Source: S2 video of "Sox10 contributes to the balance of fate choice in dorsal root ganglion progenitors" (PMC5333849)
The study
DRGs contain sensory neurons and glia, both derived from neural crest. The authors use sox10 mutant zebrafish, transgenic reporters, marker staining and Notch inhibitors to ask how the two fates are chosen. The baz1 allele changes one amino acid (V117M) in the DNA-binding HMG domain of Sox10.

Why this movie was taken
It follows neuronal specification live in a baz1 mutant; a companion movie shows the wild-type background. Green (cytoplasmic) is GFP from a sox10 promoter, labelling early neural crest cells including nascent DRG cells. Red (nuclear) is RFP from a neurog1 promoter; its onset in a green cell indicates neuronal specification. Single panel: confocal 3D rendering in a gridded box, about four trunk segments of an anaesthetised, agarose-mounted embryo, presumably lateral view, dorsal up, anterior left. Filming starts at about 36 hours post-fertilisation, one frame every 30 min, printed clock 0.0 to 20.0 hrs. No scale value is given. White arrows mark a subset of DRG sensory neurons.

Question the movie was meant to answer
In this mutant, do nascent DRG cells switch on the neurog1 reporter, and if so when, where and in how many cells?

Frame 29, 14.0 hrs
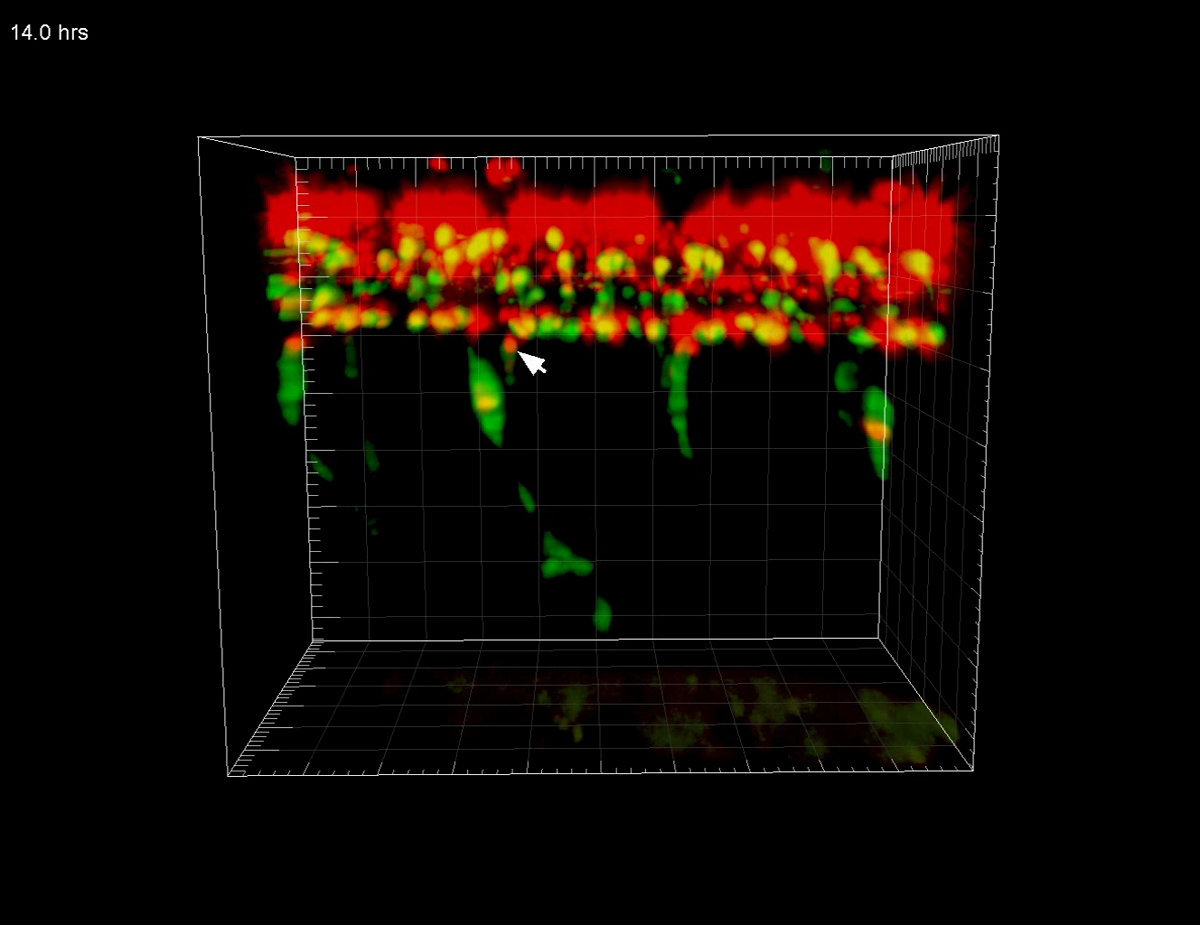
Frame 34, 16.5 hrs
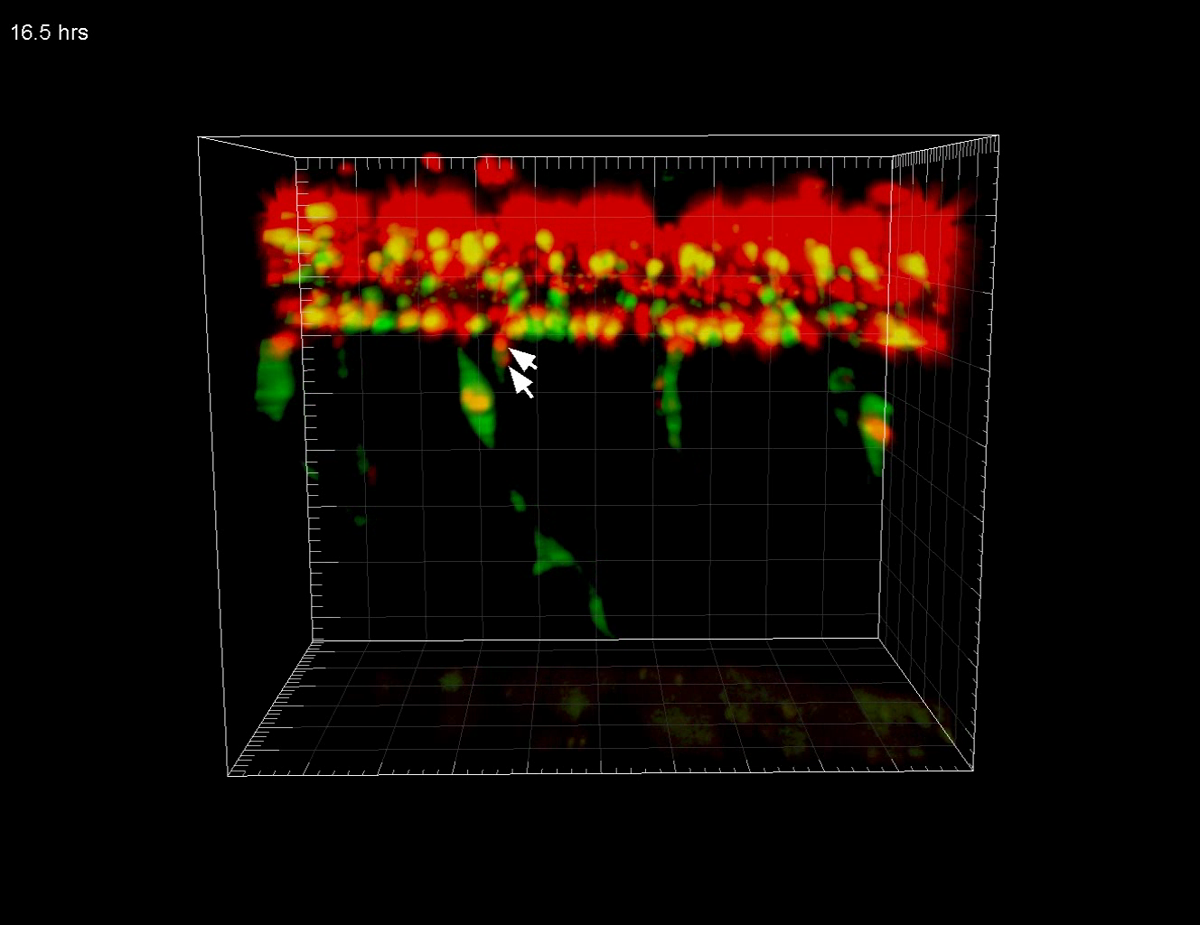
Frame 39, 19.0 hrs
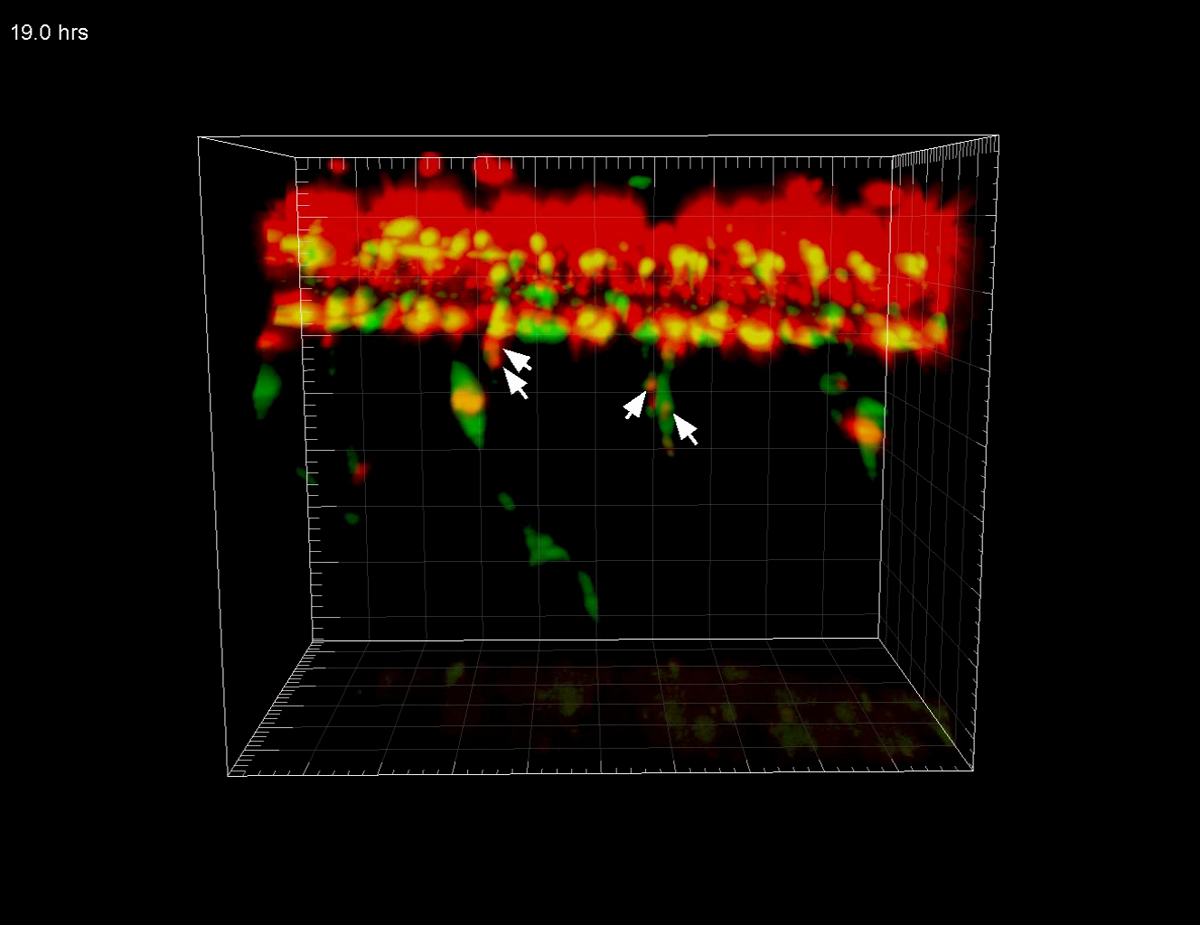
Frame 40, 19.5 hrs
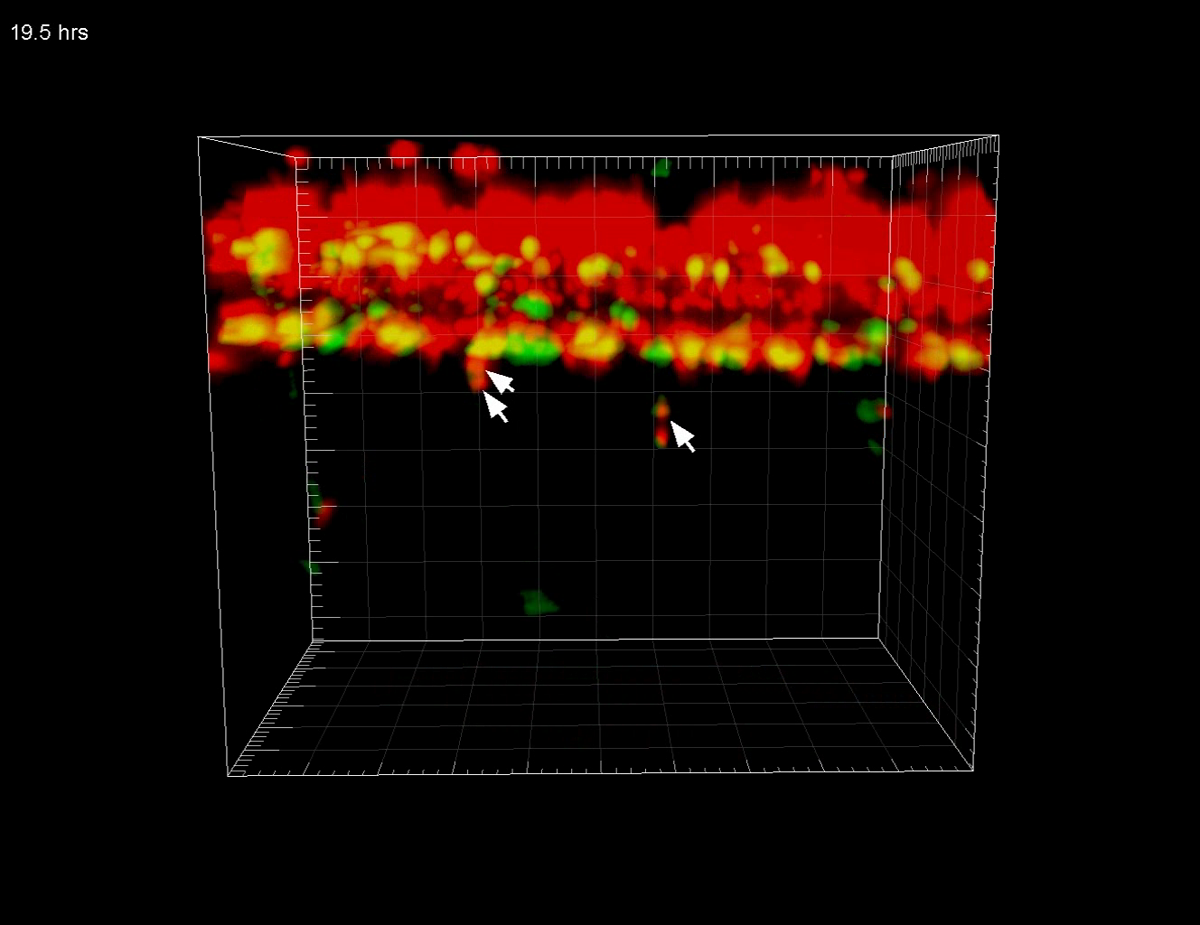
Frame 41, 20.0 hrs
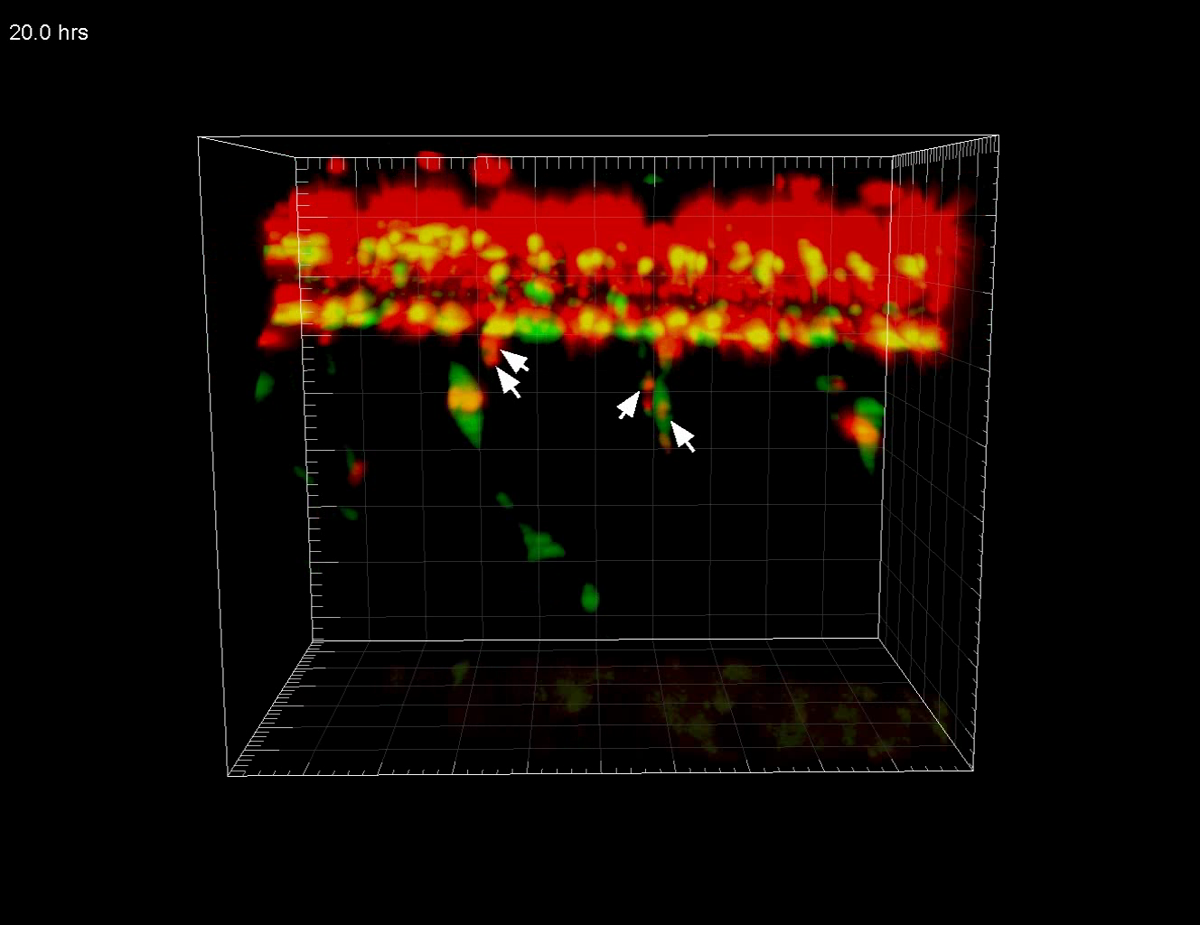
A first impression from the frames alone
A neurog1:RFP-positive cell appears far ventral to the ganglia. Frames: a faint RFP spot appears next to a dim sox10:GFP ventral cell at 16.0 hrs, brightens through 19.0 hrs and shifts with that GFP cell in the 19.5 hrs displacement, so it is real, stationary tissue. The RFP lies beside the GFP body rather than filling it. Inference: a ventrally migrating crest cell, normally expected to become glial, sympathetic or pigment-fated, may have taken the sensory route away from the DRG, perhaps because V117M Sox10 uncouples neurog1 induction from position. Alternatives are a neuron that left the deeper ganglion, an unrelated neurog1-reporter cell, or an RFP-containing phagocyte.

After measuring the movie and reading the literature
Late neuron-reporter cell appears far below mutant ganglion
In one sox10 mutant fish, one cell well below a nerve ganglion switches on a neuron-fate reporter late in the movie; it resembles the extra low-lying sensory neurons already shown in the same paper, but the movie does not show that it came from the green crest cell it touches.

In zebrafish, crest cells stream ventrally between cord and somite. A few become DRG sensory neurons; others become glia, sympathetic cells or pigment. In baz1, glial and pigment fates fail while sensory neurons are over-produced. The finding asks whether a cell far down such a stream took the sensory route.

The test that most matters came out against the simple form of that claim. If the dim sox10:GFP cell itself had switched on, red should start inside green. In 6 of 6 comparison onsets it does; here 0 of 35 onset pixels do, and only about a fifth overlap later. One other onset, in the deeper segment-3 stream, is also GFP-poor, where green had been present 1-2 h before. Faded GFP is therefore plausible but not shown; at our spot green was low all along.

The observation itself holds for one cell in one embryo. No red object exists in the window in frames 1-32, one in each of frames 33-41, growing from 35 to 397 px. It keeps a constant offset from the GFP cell and both move together in the displaced frame 40. A saturated neighbour stays flat, so gain is excluded. The other 5 of 6 ventral objects stay red-free. It is the end of a graded series of RFP+ depths, not an outlier.

In the one wild-type movie no ventral red cell turns on in 42 frames; two orange cells are there from the start, migrate and never ramp. With one embryo per genotype this is no frequency.

My reading, at about 0.6, is a GFP-faded stream cell taking a sensory-type fate late. Crest origin, neuronal identity and mechanism are untested, including any uncoupling of neurog1 from position. Rivals are an induced GFP-negative neighbour, an incoming or unrelated cell, and a phagocyte.

The source paper already holds the class. S1 Fig says supernumerary isl1+ cells are often more ventral; Fig 3H and 3K arrow ventral Hu+ cells; Fig 1 shows ventral neurod1. Fig 3H's cell is GFP+, unlike ours. Fig 8 reports reporter onset in cells adjacent to Sox10(baz1)-expressing cells, under overexpression, which matches our geometry but may be protein instability. S2 Fig does not arrow this cell.

What remains is small: one live, GFP-poor ventral onset. Single optical sections, Elavl and macrophage staining, and counts per segment in mutants and siblings would decide.

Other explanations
1) GFP-negative neighbour induced by the mutant crest cell it touches: about 0.12. For: GFP-poor red starts in contact with a GFP cell; the paper's Fig 8 reports neurog1 reporter in Sox10(baz1)-negative cells, always adjacent to Sox10(baz1)+ cells. Against: Fig 8 is overexpression at 10 hpf and the authors offer protein instability as well; 5 of 6 ventral objects show no red at all.
2) Cell that moved in RFP-negative, from the ganglion or another plane, or an unrelated (e.g. autonomic) reporter cell: about 0.12. For: no GFP history at the spot. Against: stationary once red; no TH or phox2b on the medial pathway.
3) Phagocyte with red cargo: about 0.09. For: red abutting but outside green. Against: fixed offset for 4 h, smooth ramp, negligible TUNEL in DRG cells. No macrophage marker.
4) Pigment-type or dual-colour cell as in WT: about 0.04. WT cells are 2 of 2 present from frame 1, migrate, do not ramp, red:green 1.0-1.7, against about 8 here. Their pigment identity is inferred.
5) Artefact: about 0.03. Against: stable reference nucleus, 5 of 5 green ventral objects red-free, co-movement in f40.

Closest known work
PMC5333849 (source; passages and figures opened) is nearest. Same: baz1, medial pathway, ventral Hu+/isl1+ cells at 48 hpf, and reporter onset next to Sox10(baz1) cells in overexpression (Fig 8). Different: Fig 3H's cell is fixed and GFP+; this one is live, about 52 hpf, GFP-poor at onset. Left as new: the live onset time at one ventral site and its GFP-poor start, n = 1.
PMC7886338 (passages opened): wild-type sox10:GFP trunk atlas; sensory progenitors neurog1/neurod1/elavl4+, sympathetic cells th/dbh+. Marker context only.
PMC7049171, PMC3438120, PMC6489353, PMC3601810: only search openings read, not opened; neuron-glia choice, late DRG neurons or olfactory neurons, no ventral ectopic DRG neurons seen in the part read.
Carney et al. 2006 (first description of baz1): not found in the searchable set, not opened.

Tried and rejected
Went against my first reading: red-in-green overlap at onset, 0 of 35 px here against 6 of 6 comparison onsets fully inside green; lower thresholds do not rescue it. My earlier statement that low green is simply expected was too strong.
An apparent loss of green at the spot before onset followed from the GFP body's centroid shifting; at fixed y it disappears, so it is not used.
A red lobe beside the segment-4 nucleus (f36-41) could not be separated from that nucleus and is not counted.
Rejected: gain, bleed-through, drift or shifted stack, descent of an already red neuron, WT equivalent. Searches gave nothing nearer than the source.

